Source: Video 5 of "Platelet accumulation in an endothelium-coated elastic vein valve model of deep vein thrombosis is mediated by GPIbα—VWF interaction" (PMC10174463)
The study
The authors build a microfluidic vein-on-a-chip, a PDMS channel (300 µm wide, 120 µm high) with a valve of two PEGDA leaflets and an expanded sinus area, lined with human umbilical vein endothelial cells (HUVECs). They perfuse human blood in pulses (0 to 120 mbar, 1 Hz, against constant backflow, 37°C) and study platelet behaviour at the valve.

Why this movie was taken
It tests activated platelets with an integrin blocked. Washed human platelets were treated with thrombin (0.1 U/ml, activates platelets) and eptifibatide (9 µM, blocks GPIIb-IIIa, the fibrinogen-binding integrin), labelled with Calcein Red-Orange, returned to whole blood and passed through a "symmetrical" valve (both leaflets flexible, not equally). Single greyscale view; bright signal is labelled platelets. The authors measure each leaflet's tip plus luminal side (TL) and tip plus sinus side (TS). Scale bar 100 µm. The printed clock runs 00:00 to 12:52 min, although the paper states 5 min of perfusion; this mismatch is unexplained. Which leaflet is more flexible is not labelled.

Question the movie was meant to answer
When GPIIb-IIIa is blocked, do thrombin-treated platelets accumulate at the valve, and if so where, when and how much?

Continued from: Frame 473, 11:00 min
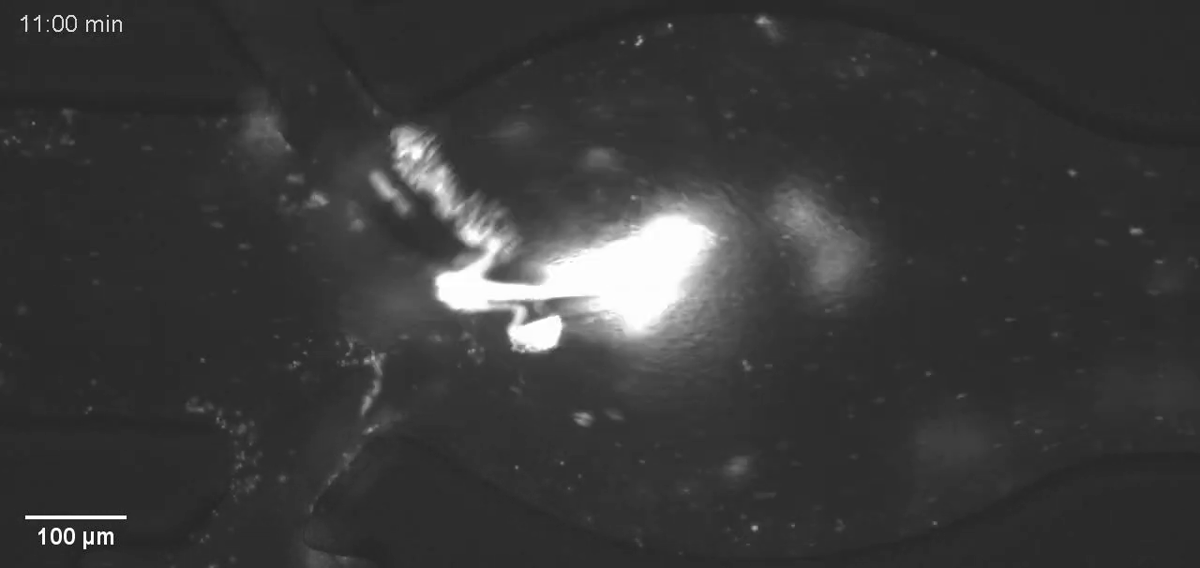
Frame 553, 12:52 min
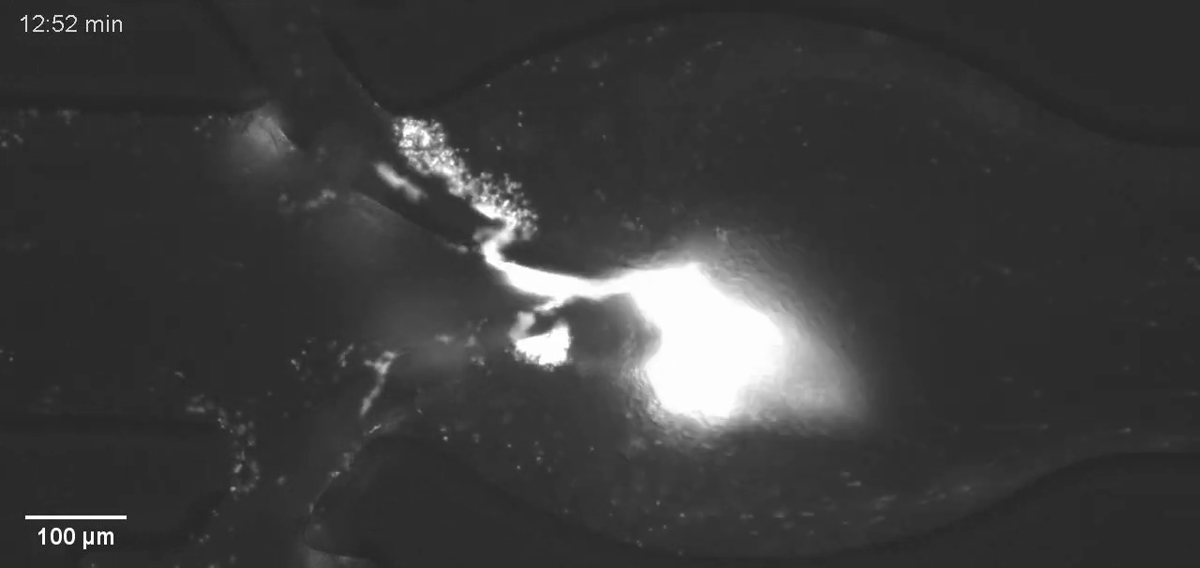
The platelet deposit now works as a flexible, anchored thrombus that bends with flow without breaking, and it has grown. Around 11:07 to 11:20 more large aggregates stream through the valve, and some come to rest downstream in slow flow. Near 11:47 the deposit enlarges in one step between consecutive frames, probably across a recording gap; compared at the same flow phase it then covers about a third more area than at 11:40, and this size holds to the end.

Each cycle reshapes it. In slow flow at 12:40 to 12:45 it retracts toward the leaflet tips as a compact knob, somewhat rounder than at 11:00; by 12:47, when fast flow hides transit platelets, it has swung downstream and toward the lower leaflet's side as a wedge over 200 µm long, though saturation exaggerates it. By 12:52 it is rounding up again as flow slows. The difference between knob and wedge is drag and changed orientation, not growth.

The narrow neck at the upper tip, the sinus-side coat and the strand to the lower-tip clump all persist, so the cohesive bonds survive repeated loading. Platelets thus accumulate despite eptifibatide, but without an unblocked control here, partial inhibition cannot be excluded, nor can fibrin or GPIb be assigned the role.

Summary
Each pulse drives fast flow through the open valve. Between pulses, flow reverses weakly and pushes deposits back toward the closing leaflets, while the sinuses hold slower, exchanging platelets. The movie is 11 blocks of about five cycles, each cycle ten frames or 14 s by the clock, with abrupt jumps between blocks. At 1 Hz a cycle is really about 1 s, so the movie probably joins 5 s clips taken roughly every 30 s over 5 min. That would explain the clock mismatch; real speeds would be about 14-fold higher than the clock gives, and most growth fell in unrecorded gaps.

At 00:00 platelet clumps lay mainly on the lower leaflet. By 01:07 both leaflets carried deposits. From about 03:27 the lower leaflet dominated, until 04:38, when a strand appeared from the upper tip; it had thickened into a 250 µm mass by 05:50. A coat on the upper sinus side appeared near 07:01, and a knob with a strand bridging the leaflets near 08:12. A shower of aggregates at 10:45 was mostly washed away but left the deposit about a fifth to a quarter larger. It grew by about another third near 11:47 and persisted to 12:52.

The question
Yes: in this run, thrombin-treated platelets accumulate despite eptifibatide. Location changes: lower-leaflet clumps at 00:00, both leaflets from 01:07, the upper tip from 04:38, then the upper tip plus its sinus side, with a smaller lower-tip clump, from 08:12. The largest lasting step comes near 08:12 by the clock, across a gap. Compared at the same flow phase, the connected mass changes little from 08:12 to 10:42, then gains over half again by 11:47. Saturation and glow prevent counting platelets.

The movie answers partly: presence and place clearly, timing and amount only roughly. It has no unblocked control. The companion movie of thrombin-treated platelets without eptifibatide shows a tip mass about 235 µm long, so the block did not abolish such deposits, but one run of each, with different clocks and exposures, cannot show whether it reduced them. Unlabelled leaflet flexibility leaves the preferred side's mechanical cause open.

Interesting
1. The upper sinus-side coat stays granular and does not grow after 07:01, while the tip mass is dense and stretches as one body. Different bonds may coexist. In flow-reversal devices, von Willebrand factor–platelet strings still form when this integrin is blocked, but need GPIb binding (PMC11797557), whereas eptifibatide strongly reduces the integrin's strong bonds to fibrin (PMC5636895). That favours GPIb, but is no proof here. Test with labelled fibrin, hirudin, and GPIb or P-selectin blockade at lower exposure.

2. A tethered mass swings every pulse, and a strand links both leaflets from 08:12. It could limit opening and closure, or shed emboli; in an earlier valve model, tip clots detached at a critical size (PMC7497694). The motion and persistence are clear; impaired valve function is a guess. Test by tracking leaflet edges and flow before and after dissolving the deposit.

3. Aggregates filling over 400 µm of the channel arrive from upstream at 10:45, and the deposit is larger after they pass, so capture of preformed aggregates probably adds to growth. Passage and gain are well supported; the aggregates' origin is unknown. Image the inlet continuously, filter aggregates out, and check residual integrin binding, since returning platelets to blood may have diluted eptifibatide.

